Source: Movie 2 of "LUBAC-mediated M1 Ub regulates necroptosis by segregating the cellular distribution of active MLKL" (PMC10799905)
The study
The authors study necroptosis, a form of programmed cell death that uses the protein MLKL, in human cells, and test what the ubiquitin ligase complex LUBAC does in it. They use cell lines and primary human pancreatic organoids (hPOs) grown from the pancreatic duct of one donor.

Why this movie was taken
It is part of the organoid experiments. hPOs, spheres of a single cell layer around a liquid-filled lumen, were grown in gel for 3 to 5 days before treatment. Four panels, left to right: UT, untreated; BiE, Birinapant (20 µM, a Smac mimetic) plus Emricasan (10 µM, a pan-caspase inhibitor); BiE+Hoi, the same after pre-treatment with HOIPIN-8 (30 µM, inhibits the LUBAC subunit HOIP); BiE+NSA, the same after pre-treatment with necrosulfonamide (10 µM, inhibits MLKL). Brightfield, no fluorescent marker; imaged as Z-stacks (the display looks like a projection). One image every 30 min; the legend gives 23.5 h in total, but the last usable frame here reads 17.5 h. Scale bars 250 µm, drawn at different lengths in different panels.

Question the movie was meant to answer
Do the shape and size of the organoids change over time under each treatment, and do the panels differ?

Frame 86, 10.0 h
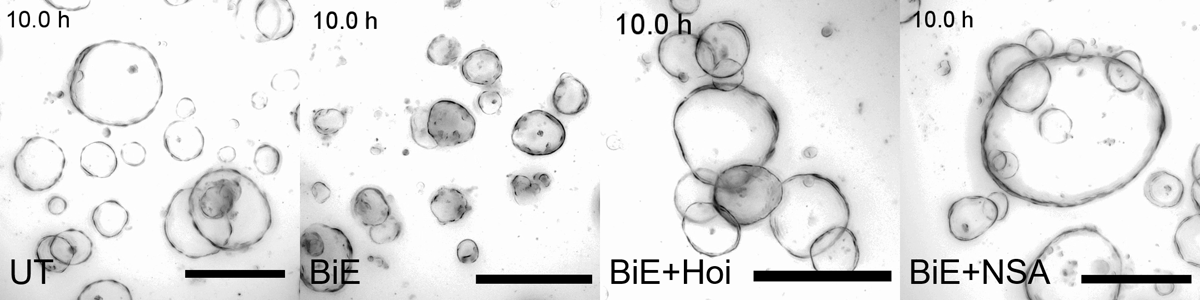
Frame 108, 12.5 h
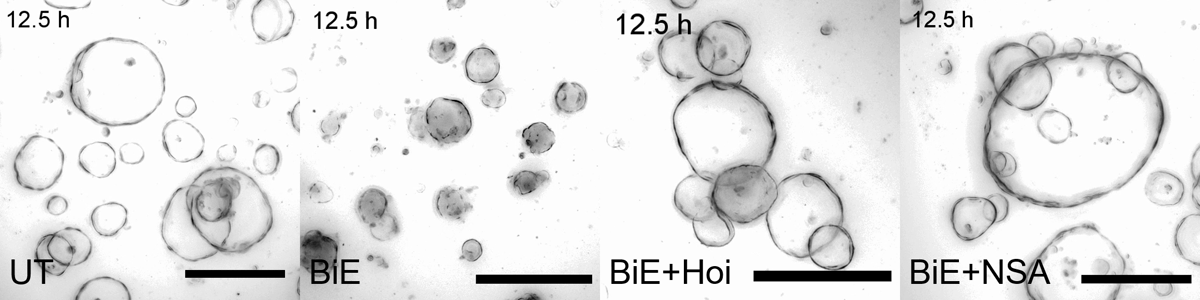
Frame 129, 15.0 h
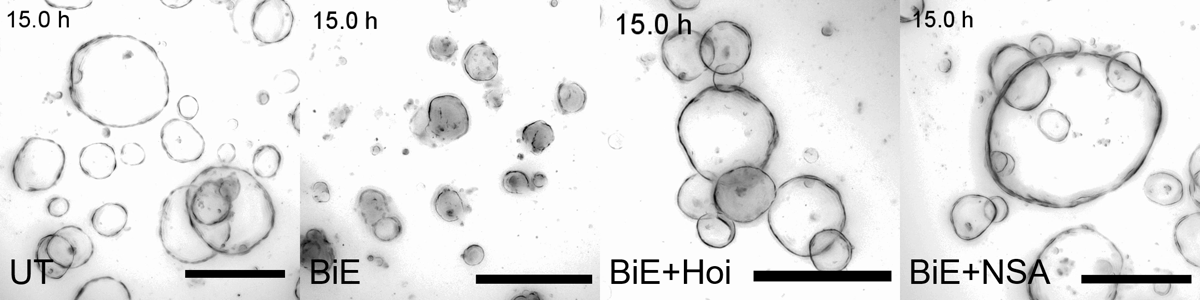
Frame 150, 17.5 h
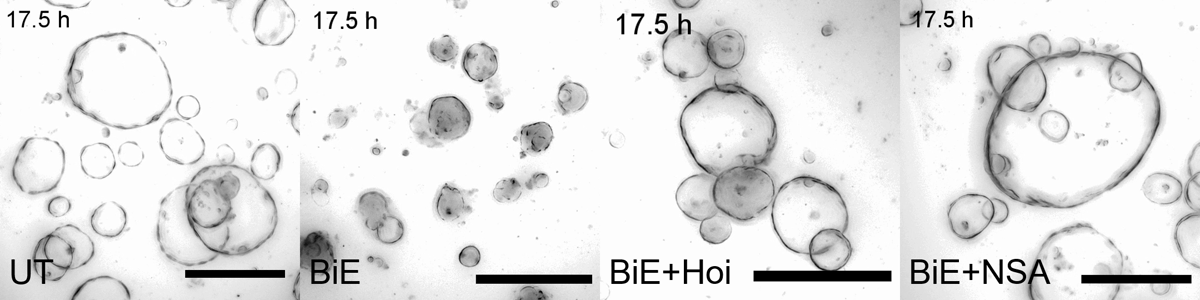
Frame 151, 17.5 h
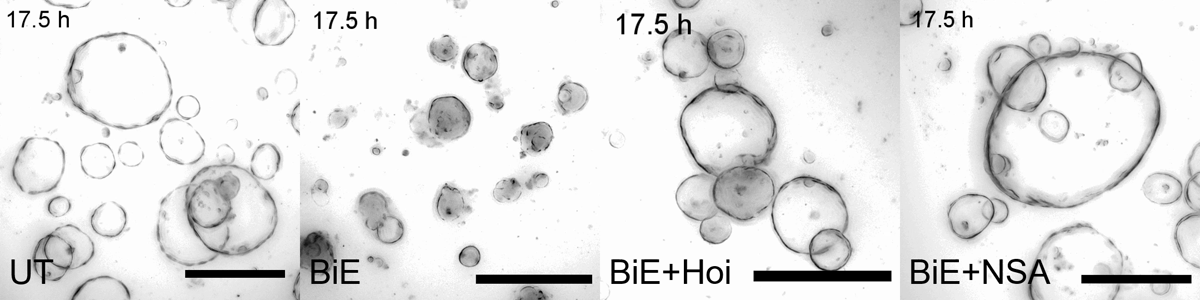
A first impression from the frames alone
A dense BiE cell cluster turns into a pale thin-walled sac with its dark material gathered at one side. Seen: the cluster is dense at 12.5-13 h, a smooth oval at 14-14.5 h and a rim around a dark core at 15 h. At 15.5-17 h it is a pale sac with a dark, rounded clump at one side, and at 17.5 h it is less regular. Known: surviving epithelial cells can close gaps, remove dead neighbours and form a lumen. Inference: survivors of the treatment may separate from dead or compact cells and rebuild a cyst within about 2 h. The same body also reshaped strongly at 2-6 h, so it probably held living, contractile cells throughout. The alternative is passive swelling of dying tissue, a giant bleb, or rotation of a body that was already two-part.

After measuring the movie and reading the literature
A moving organoid remnant briefly shows its cavity
In the drug-treated panel one small, moving, partly living clump of organoid cells looks pale and hollow for about two hours, but it already had that hollow before and is dark again later, so a rebuilt cyst is not shown.

What cannot be tested comes first. There are no single planes, so turning and refilling cannot be separated with certainty, and my motion control on untreated bodies failed. The claim concerns one body.

The first reader saw a dense BiE cluster become a pale sac with dark material at one side, and suggested survivors rebuilding a cyst in two hours. The lightening is real: dark fraction falls from 0.44 to 0.18 between 13 and 16 h, and the fitted interior rises from 147 at 15 h to 196 at 16 h. Of ten BiE bodies with usable fits, only this one and the satellite touching it lighten; eight do not.

'Turns into' is where it fails. With every time point laid out, the same body is a pale, thin-rimmed, bilobed closed structure from 2.5 to 7.5 h. It crumples at 8-9 h, still has a fitted rim at 10.5-11.5 h, is darkest at 12.5-13.5 h and pale again at 15.5-17 h. The late sac (1751-2189 um2) is no larger than the rim before the dense stage (1897-2247 um2), and cluster area stays near 1000 px. The dark mass changes sides of the rim centre in one 30 min step, and the body keeps shifting and reshaping. In a minimum projection of thick-spaced slices, a two-part body that turns could look dense and then split. That is inference. Two measurements pull the other way: summed optical density rises at 13 h, and the fitted circle is smallest then (34 um). Real compaction followed by refilling of the old cyst therefore remains a serious rival.

The supplement settles two points. At 23.5 h the body is dark and compact again, so the pale state passed. At 24 h it is FDA-positive in two lobes, with PI spots at one edge and around the satellite. The first reader was right that living cells were present and that dead material lay to one side; this does not show rebuilding.

The second movie showed no such conversion in the panels viewed (0 of 1), and Fig S7 is endpoint only. Migration, rotation, collapse and re-expansion of small pancreatic organoids are described without drug in PMC7903752. What is left as new is one example under BiE.

Mildly interesting is uneven killing: some BiE remnants keep FDA, and the upper-right organoid is a pale FDA-positive ring at 24 h, though it had not lightened by 17.5 h. Single-plane FDA/PI imaging from 10 to 24 h, with washout, would test it. Cyst rebuilding: not supported.

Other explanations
1. Partial collapse and re-inflation of the same old cyst: about 28%. For: interior 204 (7 h), 147 (15 h), 196 (16 h); circle 34 um at 13.0 h, 47-52 um later; the satellite also re-lightens; size oscillation is known in pancreatic organoids; alive at 24 h. Against: whole-cluster area flat; satellite ring stays 30-34 um while lightening; abrupt change of side; dark at 23.5 h.
2. Survivors rebuild a new cyst and set aside the dead (first reader): about 6%. For: FDA-positive lobes with PI at the edge at 24 h. Against: rim and cavity predate it; not sustained; 0 independent repeats.
3. Passive swelling of dying tissue or a giant bleb: about 3%. Against: no cluster area increase, FDA retained, sustained movement.
4. Two unrelated bodies at different depths drifting apart: about 3% as the whole story; the satellite is a separate or attached body that enters and leaves the outline.
Artefacts: specks nearly still, repeats only within time points, no splice at 15 h. Projection ambiguity cannot be removed.

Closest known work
Nearest: PMC7903752 (opened by passages). Pancreas and cholangiocarcinoma organoids at 30 min intervals; describes migration (a cluster at about 10 um/h), monolayer rotation, fusion, and size oscillation in which an organoid inflates, suddenly collapses and expands again, frequent below 400 um. Same: small pancreatic organoids that move, turn, lose and regain lumen. Left as new: only that one remnant does something like this under Birinapant plus Emricasan.
PMC6514079 (opened by passages): chicken intestinal organoids migrate 10-20 um/h, rotate, change shape, fuse. Differs: species, no death drug.
PMC13226679 (opened by passages): mammary organoids under Birinapant plus Emricasan, same imaging and FDA/PI design, donor-dependent death; no cyst re-forming in the passages read.
PMC12238380, PMC11269295 (search openings only): lumen nucleation and fusion, lumen formation; no death stimulus in the openings.

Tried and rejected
Motion control across panels failed: no complete tracks in UT or NSA, one in BiE and two in Hoi whose values were cancelled by the drift subtraction; no claim is made that the target moves more than untreated bodies. UT strips in a check were misplaced. First crop missed the body; a drift call failed and was rerun. Watershed satellite values are not used. Mid-movie diameters of the upper-right organoid in a check are unreliable. The lower-left lower lobe looked like a ring recovery because its rim contrast sharpens (34 at 13.0 h to 52 at 16.0 h), but its size and interior hardly change (56 um, 208 to 203), so it is not counted. The lower-left upper body's circle grows 52 to 78 um with interior 160 to 169; it touches its neighbour and the fit may span both, so it is neither counted nor excluded as swelling. The Fig S6C stain was matched to the movie by position and eye. Searches on lumen re-forming after death or necroptosis gave no direct match.

